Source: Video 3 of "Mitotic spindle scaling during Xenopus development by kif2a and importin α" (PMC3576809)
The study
The authors make cytoplasmic extracts from frog embryos at different stages, compare the spindles that form in them, and ask what sets spindle length. Two of the proteins they examine are kif2a, a kinesin-13 family protein, and importin α, a nuclear transport receptor.

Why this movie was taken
It is a test with purified proteins, with no cells or extract. Fluorescent, taxol-stabilized microtubules (white lines on black) are immobilized in a flow chamber with an ATP-regenerating system. Only the microtubules are visible; the added proteins are not labelled. Two fields are shown side by side: one with recombinant kif2a alone (0.5 µM), the other with kif2a preincubated with importin α (1.5 µM, three times the kif2a). The panels carry no labels; by caption order, left should be kif2a alone and right kif2a plus importin α. One frame every 20 s, with a printed clock running from 0 to 380 s. No scale bar is visible.

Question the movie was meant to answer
What happens to the microtubules over time in the presence of kif2a, and does adding importin α make any difference?

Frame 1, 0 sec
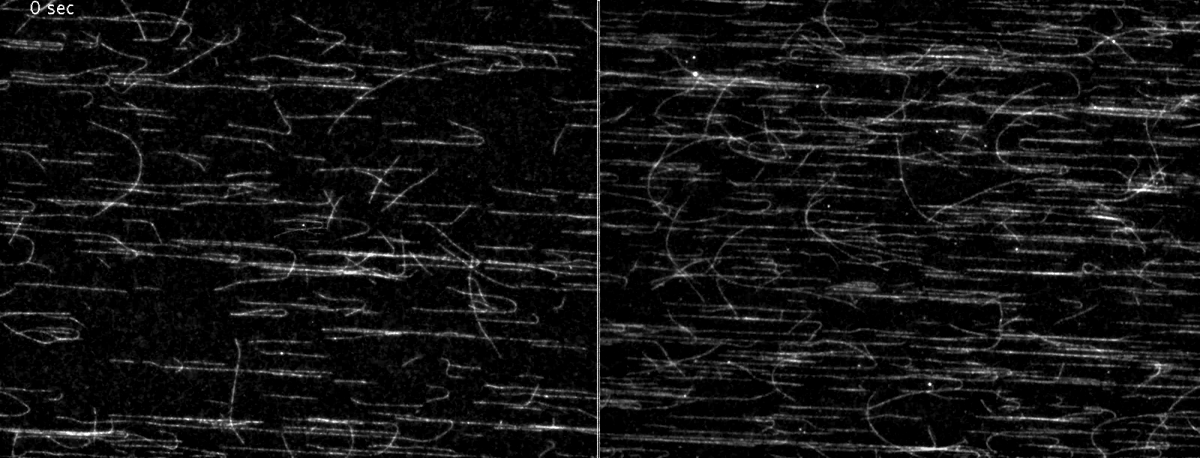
These microtubules are hollow tubes of αβ-tubulin, held together by taxol, which strengthens contacts between subunits and suppresses the spontaneous shrinkage that bare GDP-tubulin lattices undergo. Any loss should therefore need an active agent. Kif2a is a candidate: in other work, kinesin-13s do not walk along microtubules but bind their ends, bend the terminal protofilaments outward and release tubulin, using ATP to be recycled. They can act at both ends, so shortening from the tips would be its signature, distinct from breakage along the lattice. Importin α normally carries cargo bearing nuclear localization signals; here, in threefold excess, it may bind kif2a and block that activity. With no cells or extract, the test isolates a direct effect of one protein on the other.

At clock zero both fields hold long, continuous microtubules, mostly aligned, probably by flow during loading, with some bent into hairpins or arcs where they were presumably caught on the surface. The presumed kif2a-alone field is already sparser than the one with importin α. That could reflect uneven attachment or depolymerization before recording began; a single frame cannot separate these, so each field is best judged against its own start.

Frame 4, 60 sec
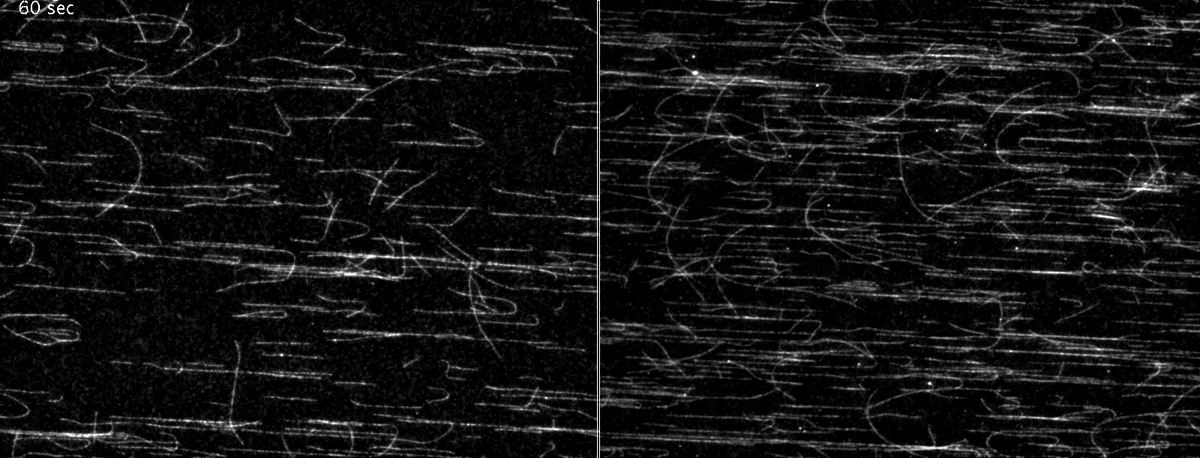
Kif2a alone is probably beginning to remove tubulin from microtubule ends, but the loss is still small. In the presumed kif2a-only field, the short curved filament near the right edge has lost a little from its upper end, the lower end of the long upper arc has drawn back slightly, and almost all other outlines remain, with continuous shafts. That favours slow erosion from the tips so far, although changes this small are close to the noise. One loss is different: a loose tuft of blurred strands near the center at clock zero is gone 20 seconds later. Nothing peels that fast elsewhere in the field, so the tuft most likely came off the surface and floated away rather than being depolymerized.

With importin α, the hairpins, the small loop and the straight microtubules keep their shapes and ends throughout the minute. This fits importin α holding kif2a inactive, but with so little loss in the other field, the comparison is not yet decisive. A slow start is plausible because taxol strengthens the lattice that kif2a must peel apart, and because kif2a must first reach the ends.

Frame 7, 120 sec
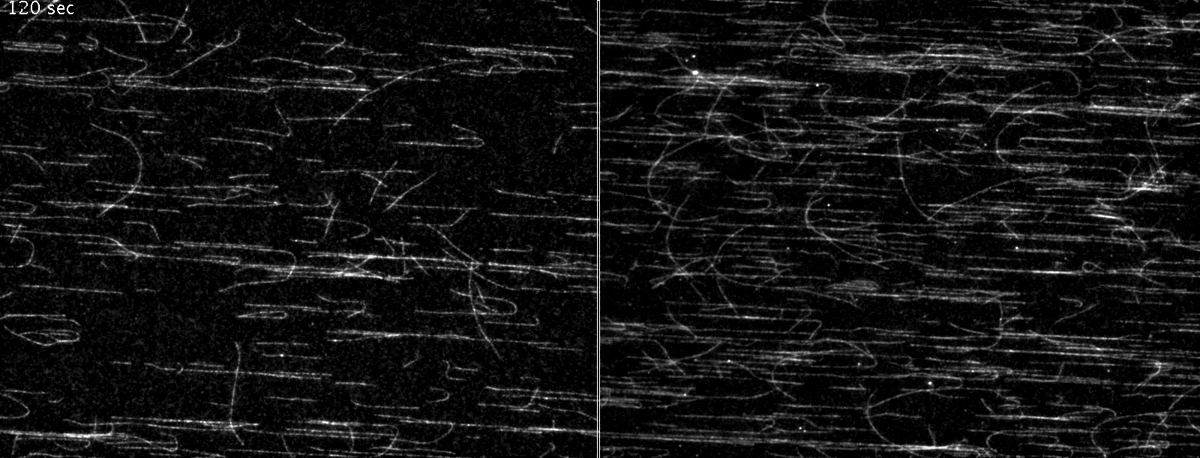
Kif2a alone is still removing tubulin slowly, and one microtubule is now losing its shaft as well as its tips. In the presumed kif2a-only field, the short curved filament near the right edge keeps retracting from its upper end, while its lower end has hardly moved. The hooked microtubule above the center has thinned to a narrow break just above its bend between 80 and 120 seconds, and the long upper arc may have a dim stretch along its shaft. Most other filaments, including the near-vertical one and the flattened loop, survive over nearly their full length. A bend is where the lattice is strained, so protofilaments may open more easily there, but a break this narrow could also be a dim patch; it should widen if kif2a can use the two ends it exposes.

With importin α, the microtubules hold their ends and bends; even the tiny loop and short isolated hooks are intact, with only slight dimming. That is consistent with kif2a being inhibited, and also shows that the taxol lattice is stable under these imaging conditions. The difference between fields is still modest, so the case rests on whether the losses accumulate.

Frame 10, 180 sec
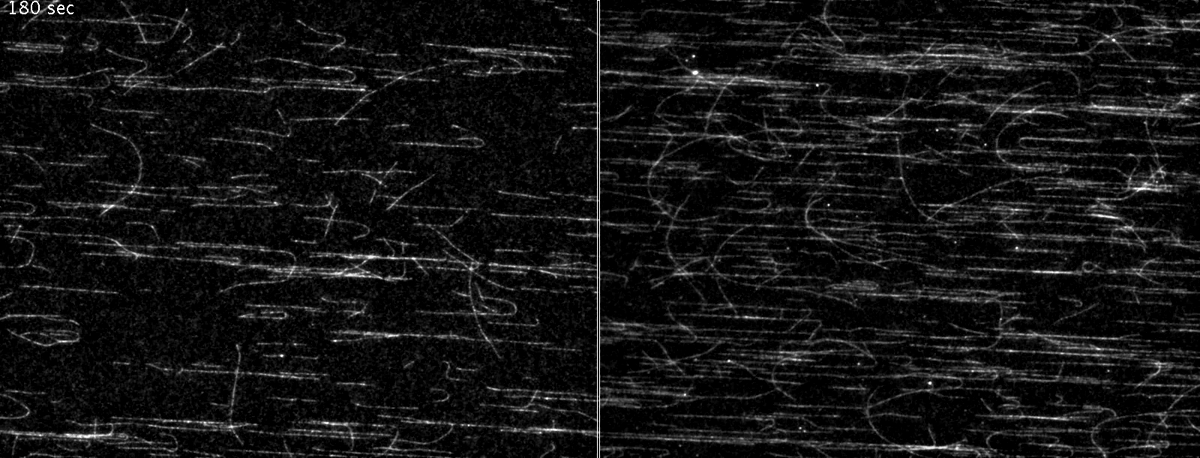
Kif2a alone is now opening gaps along microtubules as well as trimming their tips. In the presumed kif2a-only field, the break in the hooked microtubule has widened, leaving its upper arm as a separate piece. The long upper arc has parted along its shaft, the long oblique filament at upper left has split from its curved tip, and the steeply angled filament near the center has a gap just below its crossing. Each gap begins narrow and then spreads. A fading stretch would simply dim in place, so the spreading is better explained by two fresh ends that each lose tubulin.

This changes my view that loss is purely from the original tips. The first opening probably comes at a lattice defect, a strained bend or light-induced damage; laser light can damage and even sever microtubules in vitro (PMC9948759). Kif2a could make the opening itself or only enlarge it.

With importin α, the large arcs, hairpins and straight microtubules show no gaps or retreat. Any nicks there stay too small to see, as expected if kif2a is held inactive. The total loss is still only a few percent of the kif2a-only population, but the contrast between fields is now clear.

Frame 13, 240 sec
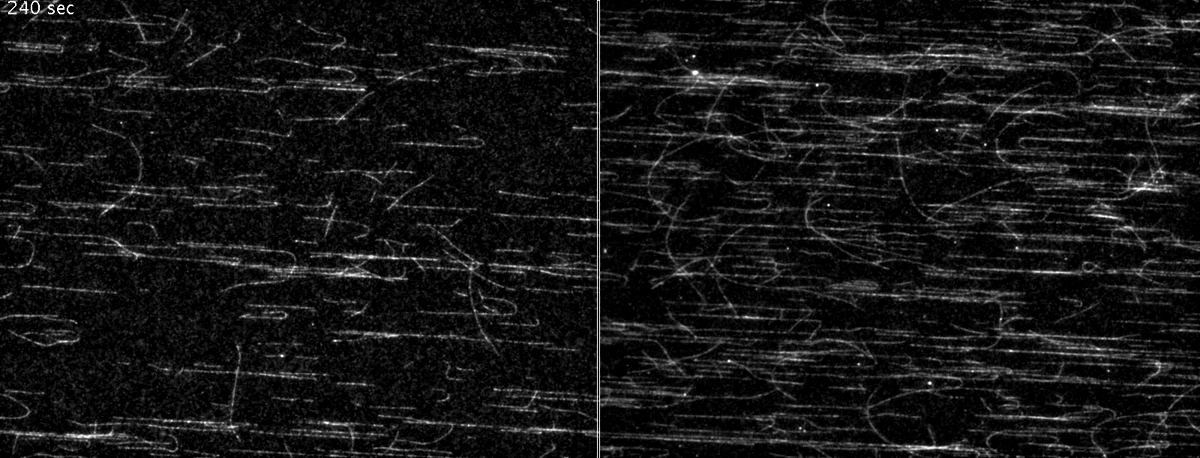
Kif2a alone keeps removing tubulin, both from original tips and from the ends exposed at breaks. In the presumed kif2a-only field, the gap in the steep filament near the center has widened, so its lower part is now a small, shrinking remnant. This is what fresh ends should do if kif2a acts on them. The bent microtubule to the right of it has lost most of its oblique arm, and the left arc has opened a gap of its own. The tiny oblique fragment lower down has almost faded to background, and only a trace of the short curved filament at the right edge is left. Long aligned filaments mostly remain. Similar loss per end would erase short polymers first, so this pattern needs no preference by kif2a for short microtubules.

With importin α, the long arc, the hairpins and even short isolated microtubules keep their ends and contours. Their stability continues to favor inhibition of kif2a, probably by direct binding, although this movie does not show the binding itself.

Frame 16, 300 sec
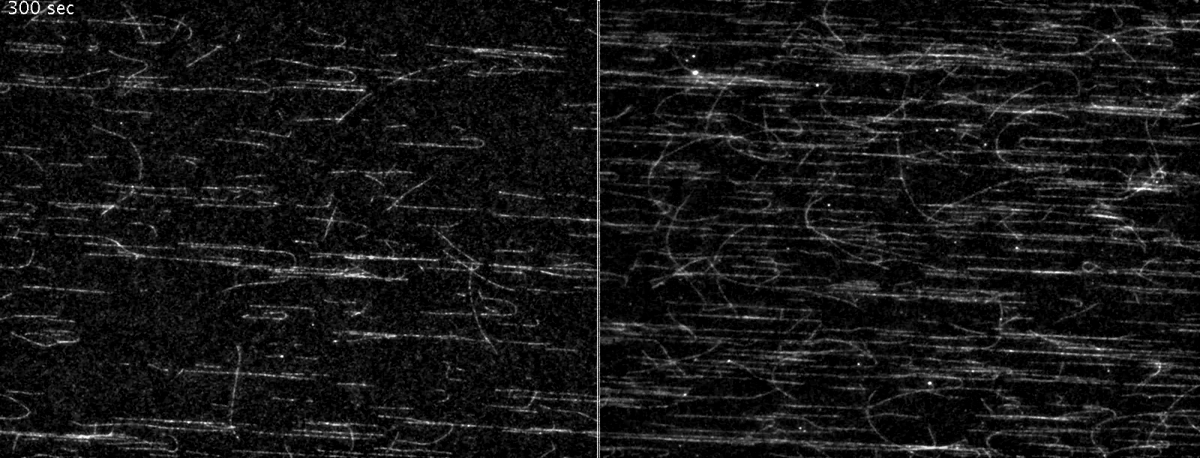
Kif2a alone continues steady disassembly, with no sudden burst, and it now reaches long polymers too. In the presumed kif2a-only field, the short curved filament at the right edge has gone completely, the lower part of the steep filament near the center is down to a speck, and the bent microtubule's oblique arm has nearly vanished. One long aligned microtubule toward the right edge has become discontinuous. The steep filament farther right ends higher at its lower tip and is beaded along its upper half. The gap in the long arc has widened further, so tubulin is still leaving the ends created by earlier breaks. Individual ends retreat by roughly one imaged filament width per minute, though some faster and some hardly at all. Such slow loss probably reflects the taxol lattice resisting the protofilament bending that kif2a imposes. The near-vertical filament keeps almost its full length, perhaps because its ends are held by the surface or lie among other filaments.

With importin α, arcs, hairpins and short pieces keep their lengths; a loosely held cluster near the right edge shifts shape without clear loss. This continues to fit kif2a inhibition, but the movie has no importin α-only or no-kif2a field to measure background loss.

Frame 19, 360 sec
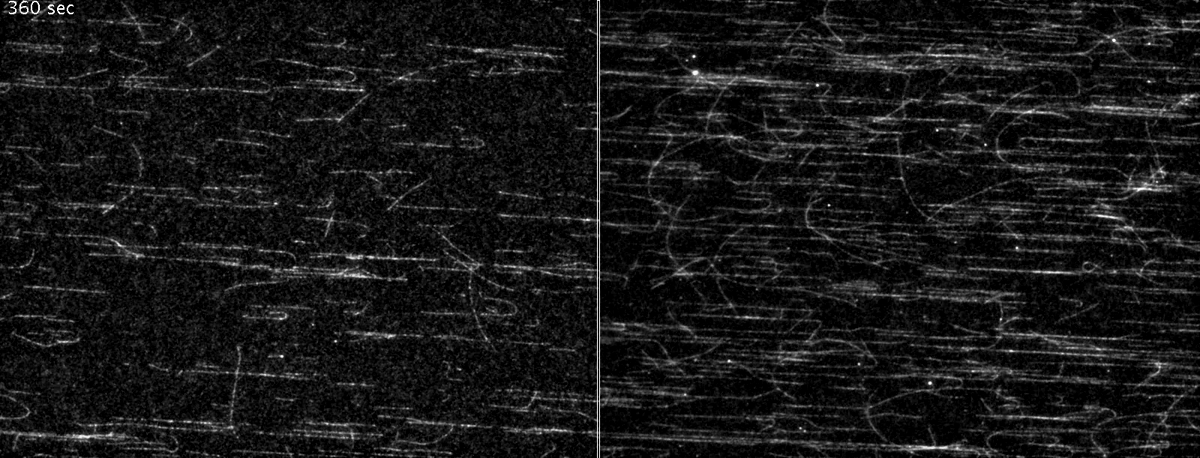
Kif2a alone keeps releasing tubulin at about the pace of the previous two minutes, with no acceleration as the six-minute mark passes. In the presumed kif2a-only field, the upper part of the left arc is broken by a widening gap. The steep filament right of center is a row of separate spots along its upper half, and the gap in the long aligned microtubule toward the right edge has grown. Of the small steep filament near the center, mainly the upper piece remains. The near-vertical filament barely changes. Breaks give a microtubule more than its original two ends, which lets long polymers lose tubulin at several places at once. Dimming makes faint stretches look worse than they are, but cleared stretches with retreating edges cannot be put down to dimming.

With importin α, the large arcs and hairpins hold their contours and ends, even where microtubules bend sharply. A few loosely attached segments shift slightly, consistent with thermal motion rather than disassembly. Importin α probably keeps kif2a from engaging microtubule ends productively, but the images cannot tell whether it blocks binding to the ends or the later removal of tubulin.

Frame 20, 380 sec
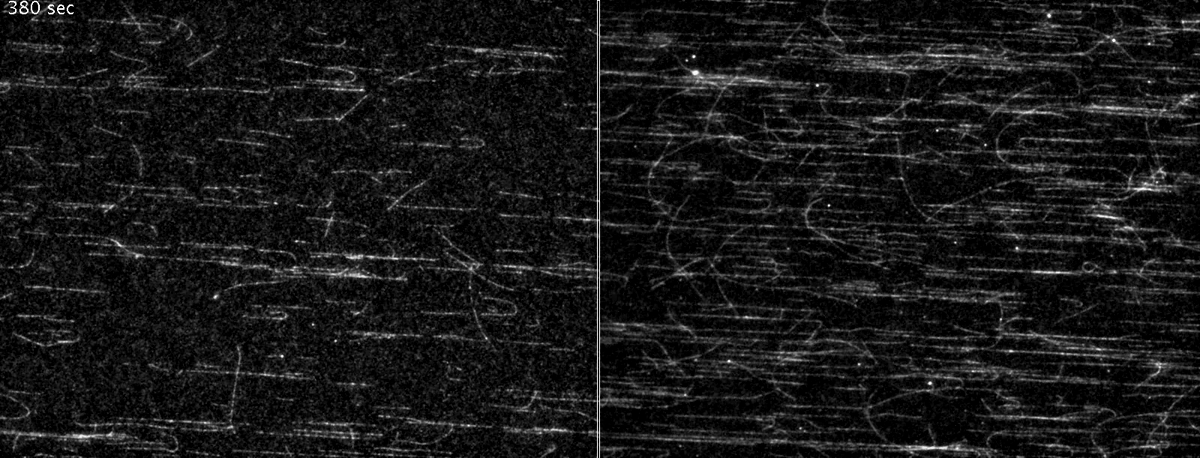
Kif2a alone produces little resolvable further loss in these last 20 seconds, as expected if each end releases tubulin slowly from a taxol-stiffened lattice. In the presumed kif2a-only field, most of the long aligned microtubules, the near-vertical filament and the beaded remains of the steep filament persist, and the gaps opened earlier stay open. A bright spot now lies just beyond the free end of the curved microtubule left of center. It is separate from that end, so it is not regrowth; it is probably a fluorescent particle or fragment that drifted in, and a new bright spot appears in the importin α field as well. No soluble tubulin is mentioned that would allow regrowth.

With importin α, arcs, hairpins and straight microtubules end the recording with their lengths intact.

Overall, roughly one sixth to one fifth of the microtubule outline present at the start is gone from the kif2a-only field, while loss with importin α is close to none. The comparison within each field does not depend on the filament density at clock zero, which may reflect earlier depolymerization or uneven loading. This fits direct inhibition of kif2a by importin α.

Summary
Taxol holds these microtubules together, so loss should need an active agent. In other work, kinesin-13s such as kif2a bend protofilaments at microtubule ends and release tubulin, using ATP. With presumed kif2a alone, changes were barely resolvable at 60 s, apart from a loose tuft that left the surface in the first 20 s. Between about 80 and 200 s, gaps opened along the hooked microtubule, the long upper arc, the upper-left oblique filament, the steep filament near the center and the left arc. The gaps then widened as the new ends lost tubulin, while original tips also retreated, typically by about one imaged filament width per minute. Short microtubules disappeared first: the curved one at the right edge was gone by 300 s. By 380 s roughly one sixth to one fifth of the starting microtubule outline was lost, although many long aligned microtubules persisted. With importin α, hairpins, arcs and straight microtubules kept nearly all their length and showed no opening gaps. Importin α probably binds kif2a and keeps it inactive.

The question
Kif2a alone slowly shortens and fragments the microtubules over 380 s, whereas microtubules with kif2a plus importin α remain nearly unchanged. So importin α does make a difference, consistent with direct inhibition since no other cell components are present. Comparing 0 with 240, 300 and 380 s shows this best; 0 to 60 s shows little. The movie answers the question partly: the direction is clear, but panel identity rests on caption order, one field represents each condition, and no kif2a-free or importin α-only control is shown. The large density difference at 0 s cannot be counted as recorded depolymerization, and crossing filaments in the denser field could hide a few small losses. The movie cannot show how inhibition occurs.

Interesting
1. Loss is uneven between ends. The short curved filament first shrinks mainly from its upper end, and the edges of the long arc's gap retreat at clearly different rates, yet other gaps widen about equally both ways. Human KIF2A strips minus ends of GMPCPP-stabilized microtubules faster than plus ends (PMC10450741), so a similar preference could act here. Low to moderate confidence; polarity-marked microtubules and kymographs would test it.

2. Several microtubules in the kif2a field break along their shafts and then shrink from the new ends, while sharply bent ones survive with importin α. Kif2a might open strained or defective lattice itself, or only enlarge nicks made by light or surface strain, which would stay invisible where kif2a is inhibited. High confidence that gaps open and widen, low on what starts them; labelled kif2a, varied light dose and a kif2a-free field would test it.

3. The background becomes grainier as filaments dim, more in the kif2a field but also with importin α. Released fluorescent tubulin could contribute, but bleaching with contrast rescaling is at least as likely. Low confidence; raw intensities, a kif2a-free control and a tubulin sedimentation assay would separate these.

